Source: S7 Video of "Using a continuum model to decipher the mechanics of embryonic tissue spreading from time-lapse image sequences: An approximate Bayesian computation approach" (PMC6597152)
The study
The authors cut animal cap ectoderm from Xenopus laevis embryos at about stage 10, culture it on a fibronectin-coated substrate, film it from above, and estimate parameters of a 2D continuum mechanical model from the images.

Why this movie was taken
It tests parameters across explant sizes. Test Explant D (initial area 2.23 mm²) is simulated with the best-fit parameters of a smaller one, Explant #8 (0.45 mm²). Left: brightfield stereoscope view of the pigmented epithelial surface; the dark red curve is the simulated tissue edge, the pale yellow dots the experimental edge. Right: absolute difference between experimental and computed density ratios (given time versus 25 min later) at each grid node, pale yellow (0) to black (about 1.6). Boundary error D and density ratios error P are printed below. Images 5 min apart; clock 0 to 570 min. Scale bar 500 µm.

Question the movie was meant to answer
How do the simulated edge and density changes compare with the filmed explant over time?

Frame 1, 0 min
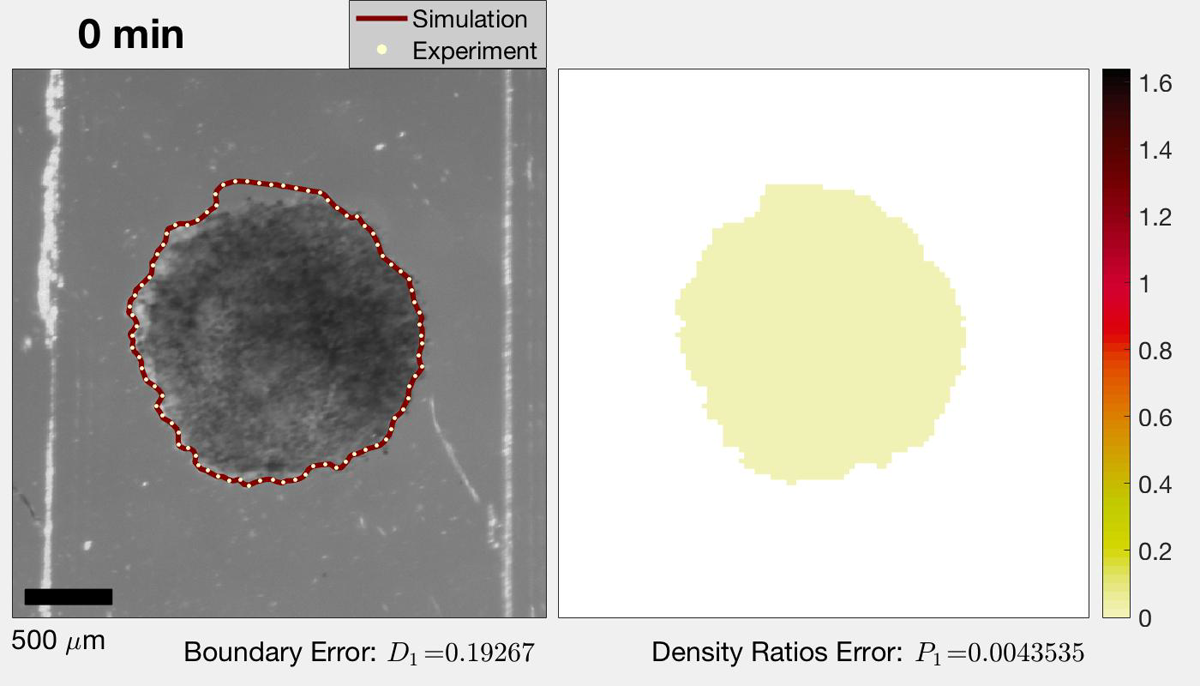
The explant is a sheet of late-blastula/early-gastrula ectoderm: a pigmented superficial epithelium, sealed by tight junctions and linked by cadherins, lying over less pigmented deep cells. In the embryo this tissue spreads by epiboly, as deep cells intercalate between one another (PMC4865533) and superficial cells flatten. On fibronectin, other work suggests that deep cells grip the substrate through integrins and marginal cells extend lamellipodia that pull outward, while the sheet's elasticity and its substrate adhesions resist. The model reduces this to edge traction, tissue stiffness and adhesion. The test is whether values fitted to an explant about one-fifth the area still predict this one, which would suggest that these properties belong to the tissue rather than to its size.

At 0 min the explant is compact and nearly round, about 1.7 mm across, and its dense, mottled pigment suggests apical surfaces not yet stretched. A pale rim along parts of the margin is probably deep cells showing beyond the epithelium; at the top the outline runs well outside the pigment, so it may enclose faint, thin cells or be a tracing error. Simulated and measured edges coincide only because the simulation starts from the filmed outline. The density map compares changes over the next 25 min, so its near-zero value is a first real test, but a weak one: a sheet that stretches only a few percent in that time leaves little to disagree about.

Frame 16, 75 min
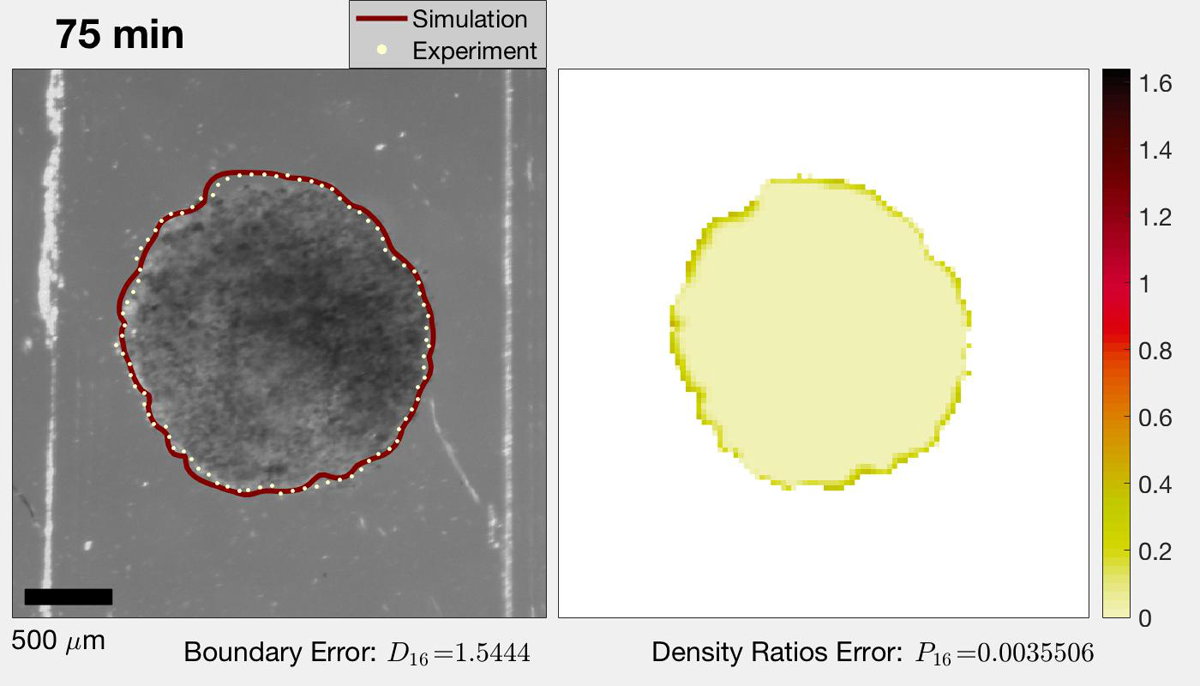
The explant begins to spread at once and steadily: its mean radius grows about 6% in 75 min, or roughly 0.7 µm/min. The superficial epithelium stretches rather than merely sliding, since the pigmented cells near the centre move apart smoothly, gaining about 3.5 to 4% in area every 25 min from the first interval. The pigment looks paler and more dispersed as it is shared over more surface, and it now covers much of the pale rim. Pigment has also closed part of the gap inside the loose outline at the top, which still doesn't settle whether thin cells lie there.

The simulated edge instead jumps ahead: it gains about 25 µm in the first 10 min, five times the filmed advance, then slows to about 0.5 µm/min. Boundary error rises from 0.19 to 1.4 by 10 min, then stays near 1.5 to 1.7. The living margin shows no clear delay, so the early mismatch probably comes from the model, which pulls at full strength on a sheet starting at rest. By 75 min the real edge has locally caught up and slightly passed the curve, so cells around the margin do not advance evenly.

Density disagreement is confined to the margin; isolated points there exceed 0.4 at 15 min, but by 75 min it is mostly 0.4 or less. The near-zero interior is a weak test, because tissue and simulation differ by only about 1% in stretch over 25 min.

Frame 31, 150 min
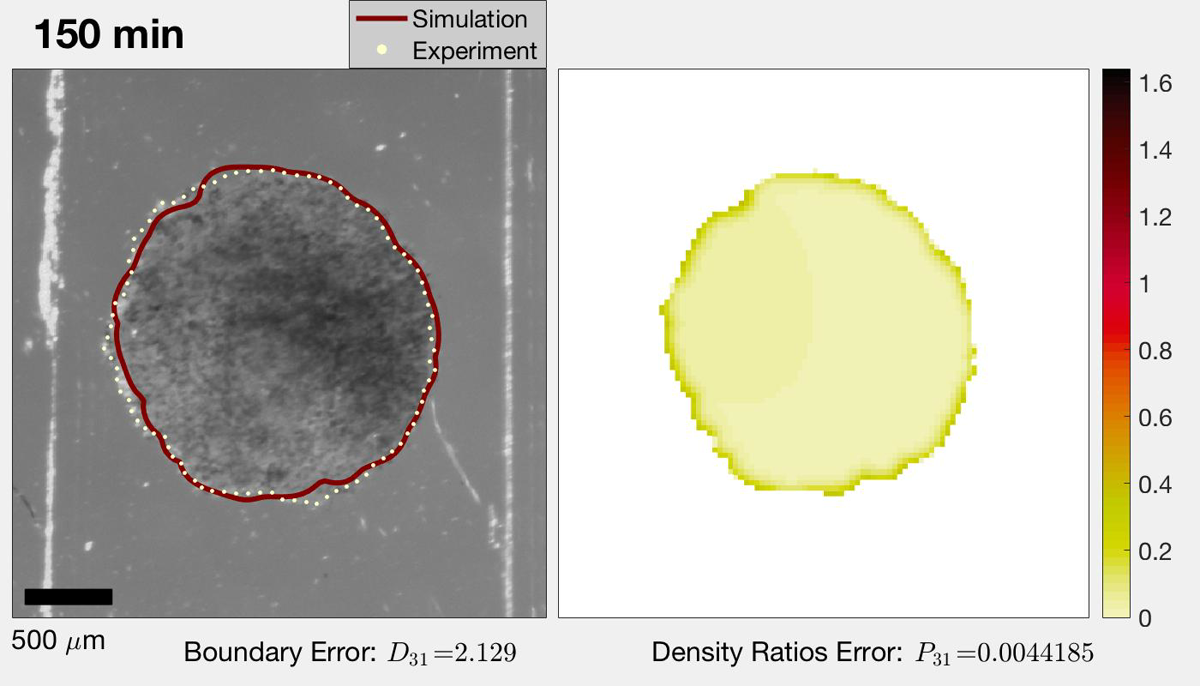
The explant keeps spreading slowly, widening by about another 5%, but its margin now advances asymmetrically. Cells on the side opposite the darkest pigment have moved about 70 µm and mostly overtaken the simulated edge, while cells beside the dark region and at the top mostly trail it. Marginal cells probably differ in fibronectin grip, or the darker tissue may be thicker and less stretched. Identical traction and stiffness all around would not readily produce this difference, so boundary error rises from 1.54 to 2.13, mostly by 125 min.

The central pigmented cells meanwhile stretch more slowly, from about 4% in area per 25 min at the start of the interval to 2.7% by its end. The sheet may be stiffening as it tightens, or the first, easily yielded slack may be used up.

The living edge also fills its indentations, whereas the simulated edge keeps those of the starting outline. Marginal cells may crawl into the free space, or tension along the edge may straighten it.

Density disagreement remains strongest at the margin. A very faint patch now extends inward from the faster side, but it is one colour step, below about 0.05, and is absent in the frame before, so it cannot yet be read as a distinct behaviour of those cells. Because the map shows absolute differences, it also cannot say whether the real cells thin more or less.

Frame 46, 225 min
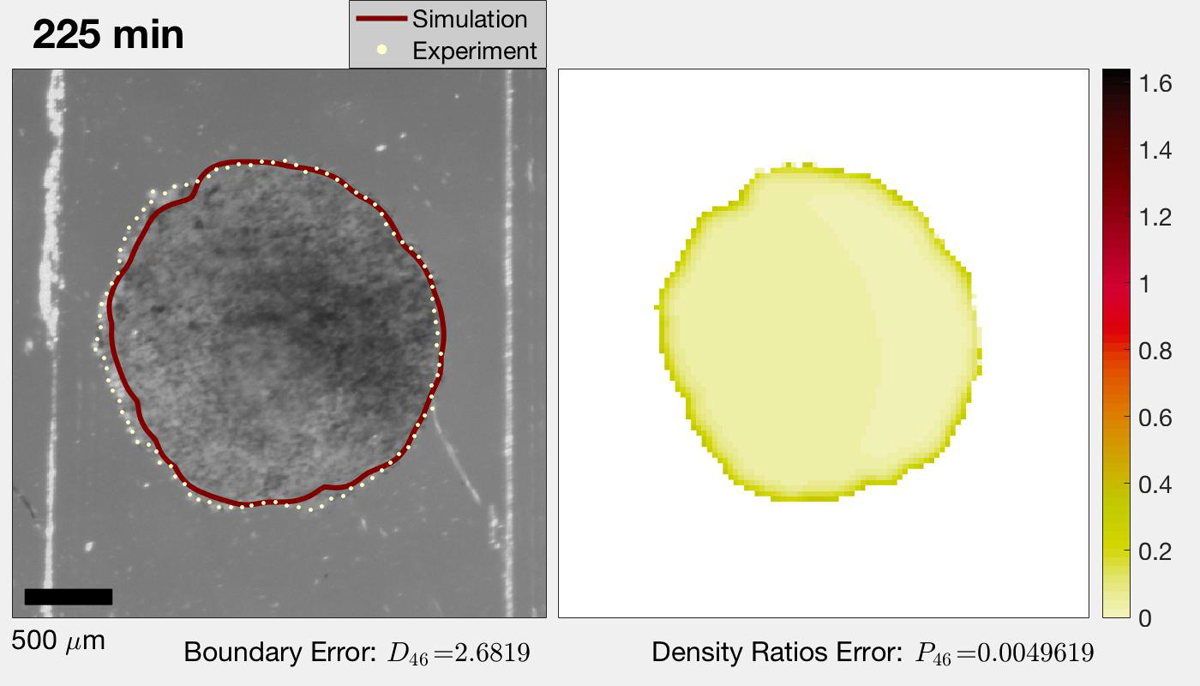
The explant keeps spreading at about the same slow pace, widening by roughly another 5%, while the simulated sheet gains only about 3%. Cells on the side opposite the dark pigment move about 60 µm farther and extend their lead. Cells at the top, which had trailed, now largely reach the predicted edge, and those along the bottom, which had about matched it, now lead by roughly 30 µm; only the margin beside the dark tissue still lags slightly. Boundary error therefore climbs from 2.13 to 2.68, fastest after 200 min. The central pigmented cells stretch at a nearly constant 2.7 to 2.9% in area per 25 min, a little more than the 2.2% by which the simulated area grows, so the sheet is outpacing the model throughout and not only at its rim. Traction may be strengthening as more cells grip fibronectin, or the tissue may be yielding as cells flatten and deep cells rearrange; constant parameters would capture neither.

The filmed edge has lost most of its starting indentations, while the simulation still keeps them.

The faint density-error patch has spread across most of the interior. Its smooth boundary is probably one colour step in a shallow gradient rather than the edge of a distinct group of cells, and a difference below about 0.05 is what slightly faster stretching would produce. The largest mismatch remains at the margin.

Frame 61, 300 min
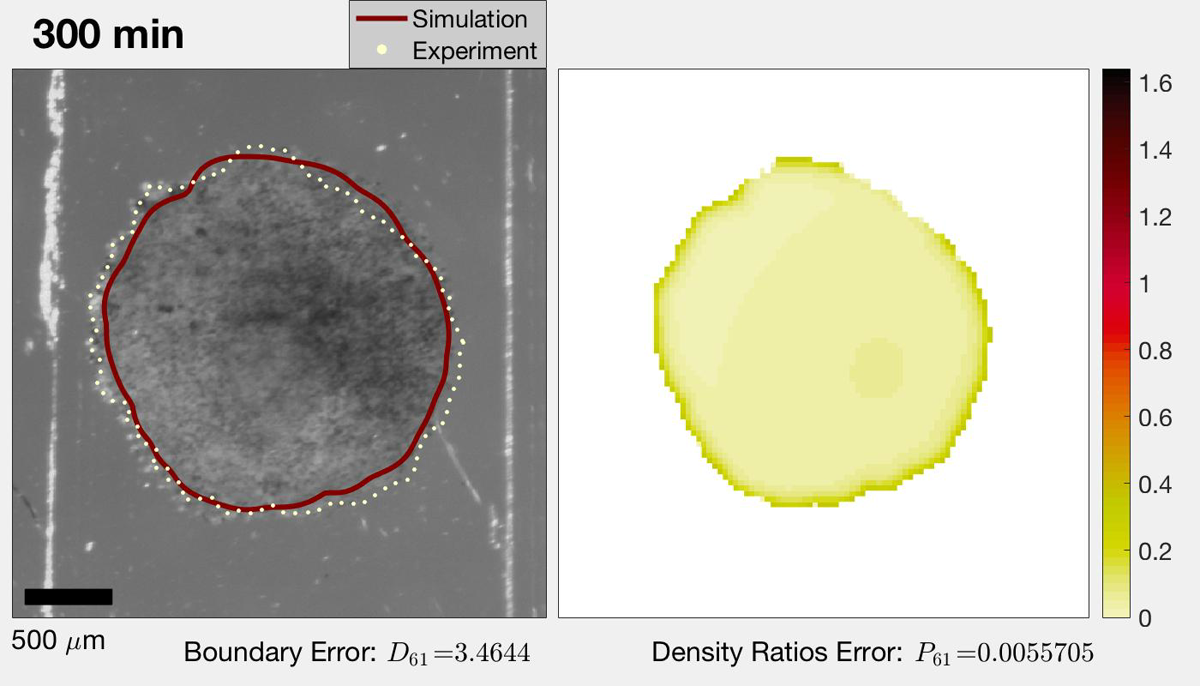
The ectoderm keeps spreading, and its interior now stretches a little faster: the central pigmented cells gain area at 3.1% per 25 min early in the interval and 3.7% by its end, while the simulation stays near 2%. The pigment keeps its broad pattern, so the sheet is probably still stretching as a coherent layer rather than tearing or mixing. On the side opposite the dark pigment, marginal cells gain about 40 to 50 µm, forming a ragged, pale fringe ahead of the pigment that is probably deep cells gripping fibronectin. By 290 min the formerly lagging margin beside the dark tissue roughly matches the simulation, which weakens the idea that this tissue is lastingly less able to spread.

The sudden mismatch at 300 min is a tracing offset: in one 5-min step the outline moves roughly 90 µm inside the pigment along the upper right and about 50 to 80 µm onto apparently bare substrate along the lower right, while the cells themselves barely move. Most of the boundary error's uneven rise, from 2.68 to 3.46, came before it, as real cells outran the model on the faster side.

Density disagreement stays strongest at the margin, but nearly the whole interior has risen by one small colour step since 225 min, consistent with tissue stretching somewhat faster than predicted. The faint spot inside it at 300 min is too weak to show distinct cell behaviour there.

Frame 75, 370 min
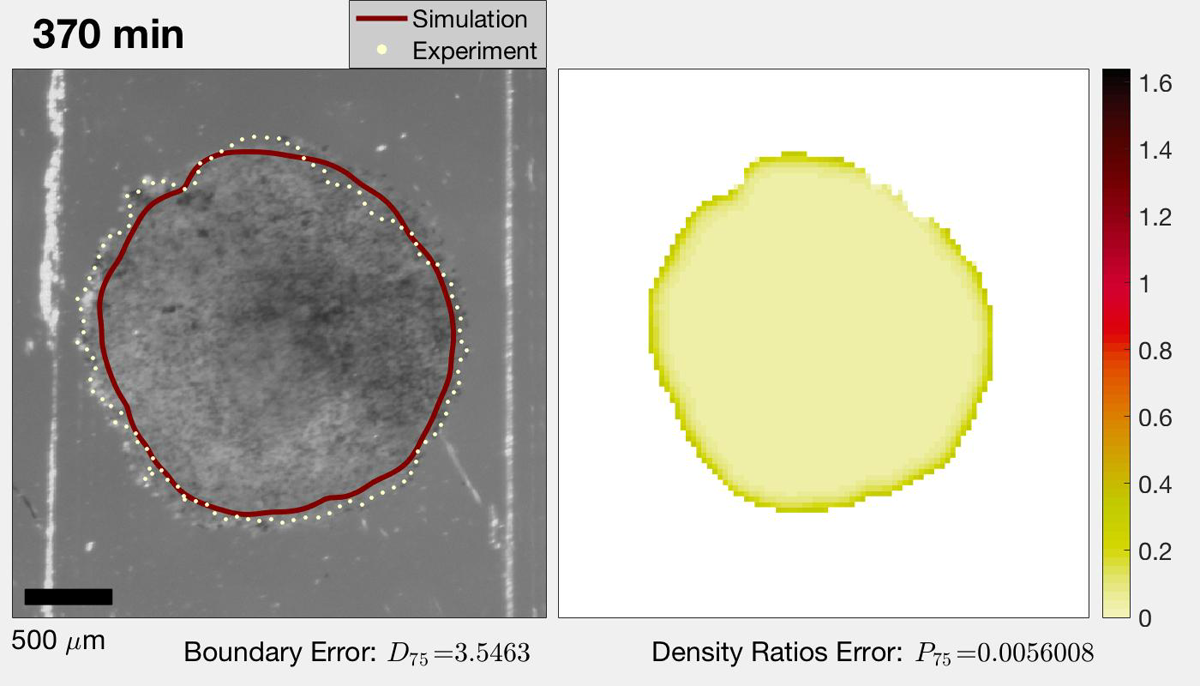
The ectoderm is still spreading as one coherent sheet, widening by about 4 to 5% against roughly 3% in the simulation, while its central pigmented cells now stretch at 4.0 to 4.4% in area per 25 min, twice the predicted rate. The side that had lagged is catching up: cells beside the dark pigment advance about 80 to 90 µm after 290 min and cross the simulated edge, whereas those opposite gain only about 40 to 60 µm. The opposite fringe becomes more lobed, as if small groups of deep cells were pulling outward ahead of the epithelium. The pigmented layer keeps its pattern and shows no tear, so cell-cell adhesion probably still carries the load between the margin and interior.

Boundary error ends almost where it began (3.46 to 3.55) but swings between 3.4 and 4.5, too abruptly for tissue moving this slowly, so much of that variation is probably tracing. At the upper right, pigmented cells now extend beyond the simulated edge while the traced outline still cuts inside them. The tissue there is therefore ahead of the model, not behind it.

Density mismatch stays highest at the margin. The interior spot grows and vanishes between frames, so it marks no lasting cell behaviour, but the slight mismatch across the whole interior persists, as faster real stretching would produce.

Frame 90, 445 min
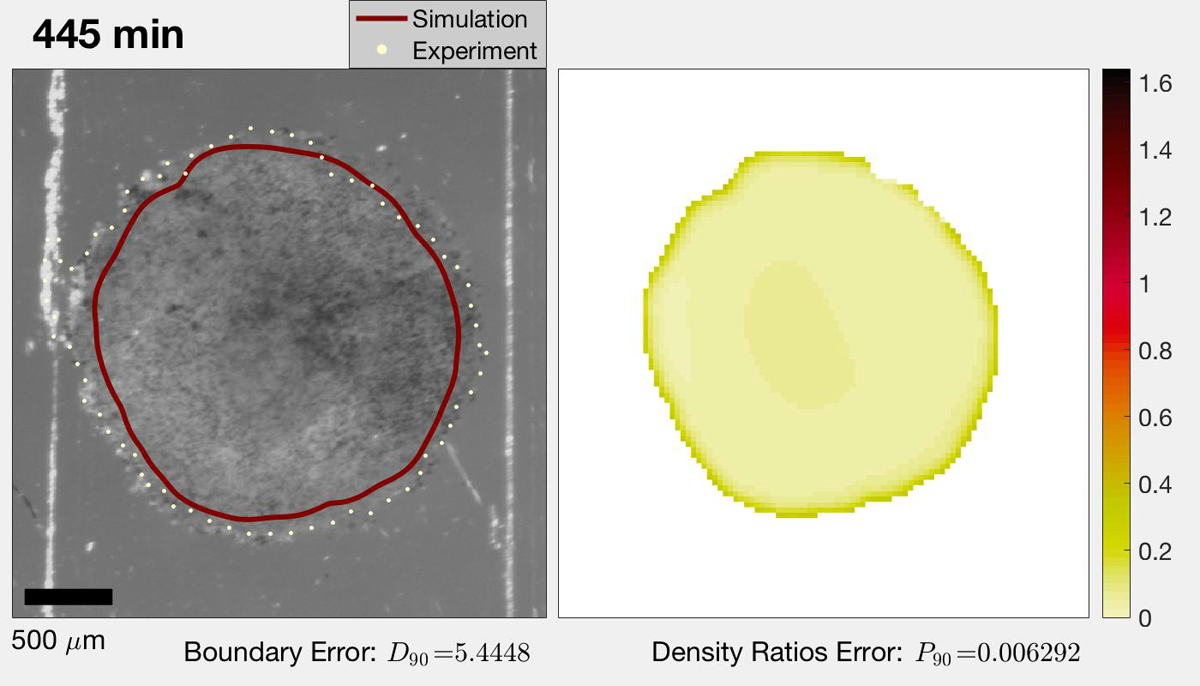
The ectoderm keeps spreading as a continuous sheet, now ahead of the simulation around nearly its whole margin. From top to bottom it widens by about 5%, against 2 to 3% for the simulation, and its central pigmented cells stretch by a little over 4% in area per 25 min, still about twice the predicted rate. The margin beside the dark tissue, once the slowest, now leads the curve by roughly 130 to 160 µm. Early lag there was therefore probably slow engagement with fibronectin or delayed yielding of thicker tissue, not a lasting inability to spread. Traction that builds, or tissue that relaxes as cells rearrange, could explain the growing lead; a simpler possibility is that the small explant's parameters make this tissue too stiff or too weakly pulled.

Opposite, the ragged fringe of probable deep cells reaches a scratch in the substrate that the outline partly follows, exaggerating their advance. Boundary error rises from 3.55 to 4.94 by 395 min, then swings between about 4.5 and 5.3 before reaching 5.44; jumps of half a unit between frames are tracing, while the underlying rise is real. The upper-right outline still cuts inside pigmented tissue. Density mismatch remains highest at the margin, while the wandering interior patch marks no fixed group of cells.

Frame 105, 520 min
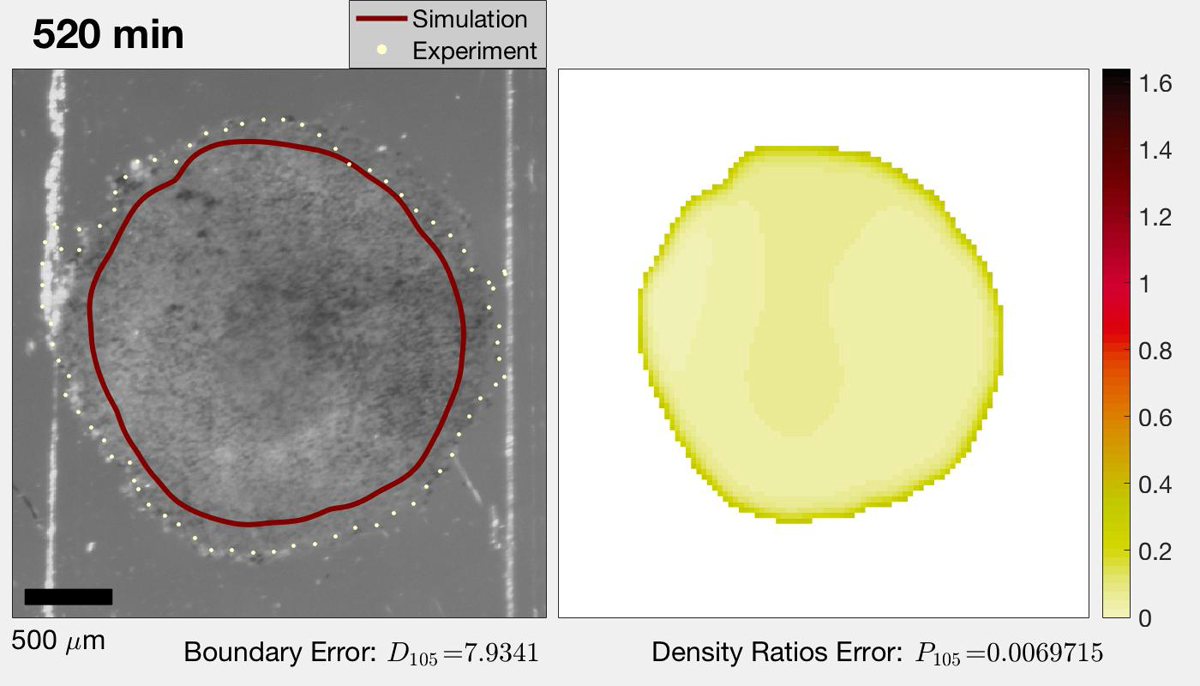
The ectoderm's margin advances a little faster than before, while the sheet behind it stays coherent and stretches at an unchanged rate. From top to bottom it widens by about 6 to 7%, against 2 to 3% for the simulation. Cells at the bottom gain roughly 100 µm, nearly doubling their lead over the predicted edge, and those at the top about 50 µm. The central pigmented cells still gain about 4% in area per 25 min, so stretch is not newly reaching the interior. An outer margin that gains speed while the interior does not fits traction or yielding that strengthens near the edge, although tracing exaggerates some of this and parameters that are simply wrong for this explant could also widen the gap. The central pigment keeps its pattern but looks more diffuse, as expected when the same pigment is shared over a larger apical surface.

Boundary error climbs from 5.44 to 6.62 by 495 min, drops to 5.71 at 500 min, then jumps to 7.82 by 510 min. The sheet neither shrinks nor leaps in those minutes, so much of this is tracing: the outline beside the dark tissue now catches a second substrate scratch. On the opposite side, the first scratch still obscures the true edge.

Density mismatch remains highest at the margin; the enlarged interior patch, reaching the top margin, is still only one small colour step above its surroundings.

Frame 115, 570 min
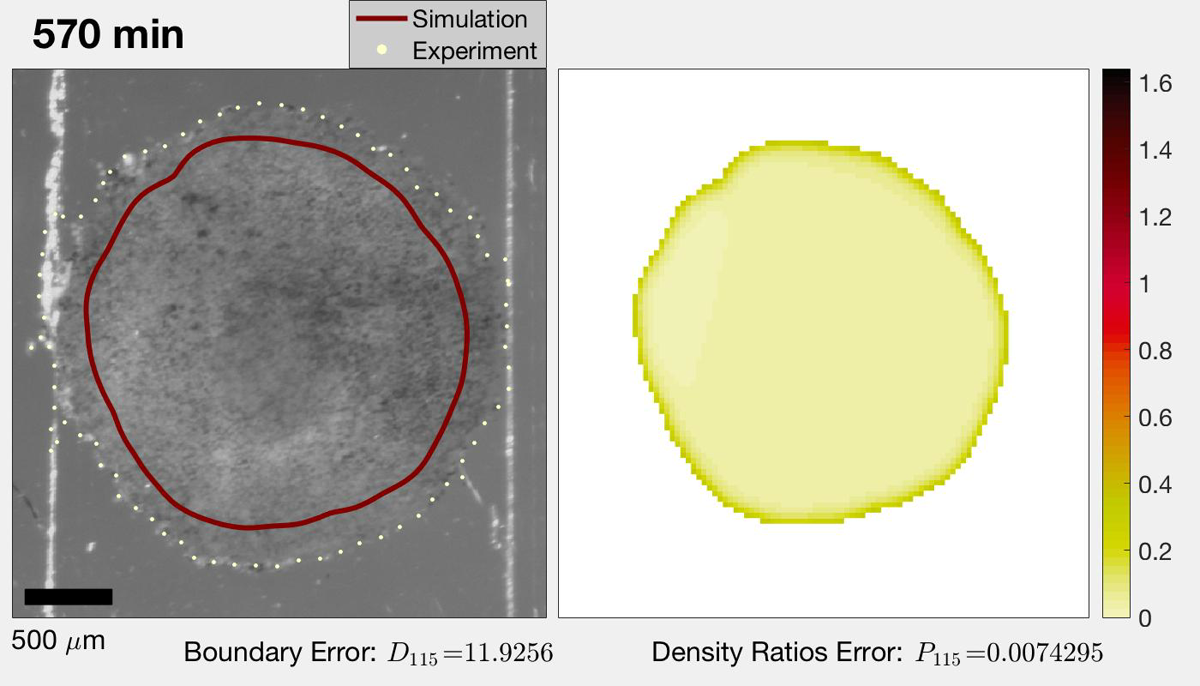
The ectoderm is still spreading as one coherent sheet at the end of the movie, and it has clearly outrun the simulation. From top to bottom its outline widens by about 7%, to nearly 2.7 mm, against 2% for the simulated edge, which reaches 2.2 mm. Its lead is now about 200 µm or slightly more at both ends. The pigmented epithelium stretches without visible tears, its cells moving outward faster the farther they lie from the centre, so junctions probably still transmit marginal pull inward.

Boundary error rises from 7.93 to 11.25 by 545 min, then levels near 12. Much of that jump is measurement: the upper-right outline, which had cut inside pigmented tissue, now lies much closer to the real margin. Earlier errors therefore understated the lead there. The scratches still distort both sides.

Density error stays highest at the margin and the interior patch vanishes, leaving a faint, nearly even mismatch of about 0.025 to 0.05 across the interior. That is roughly what a sheet stretching at twice the predicted rate should give over 25 min, so the map does register the discrepancy, but weakly, because it cannot add up hours of lag. The small explant's parameters predict coherent expansion but underpredict its extent; they may be wrong for this tissue, or its traction or stiffness may change with time.

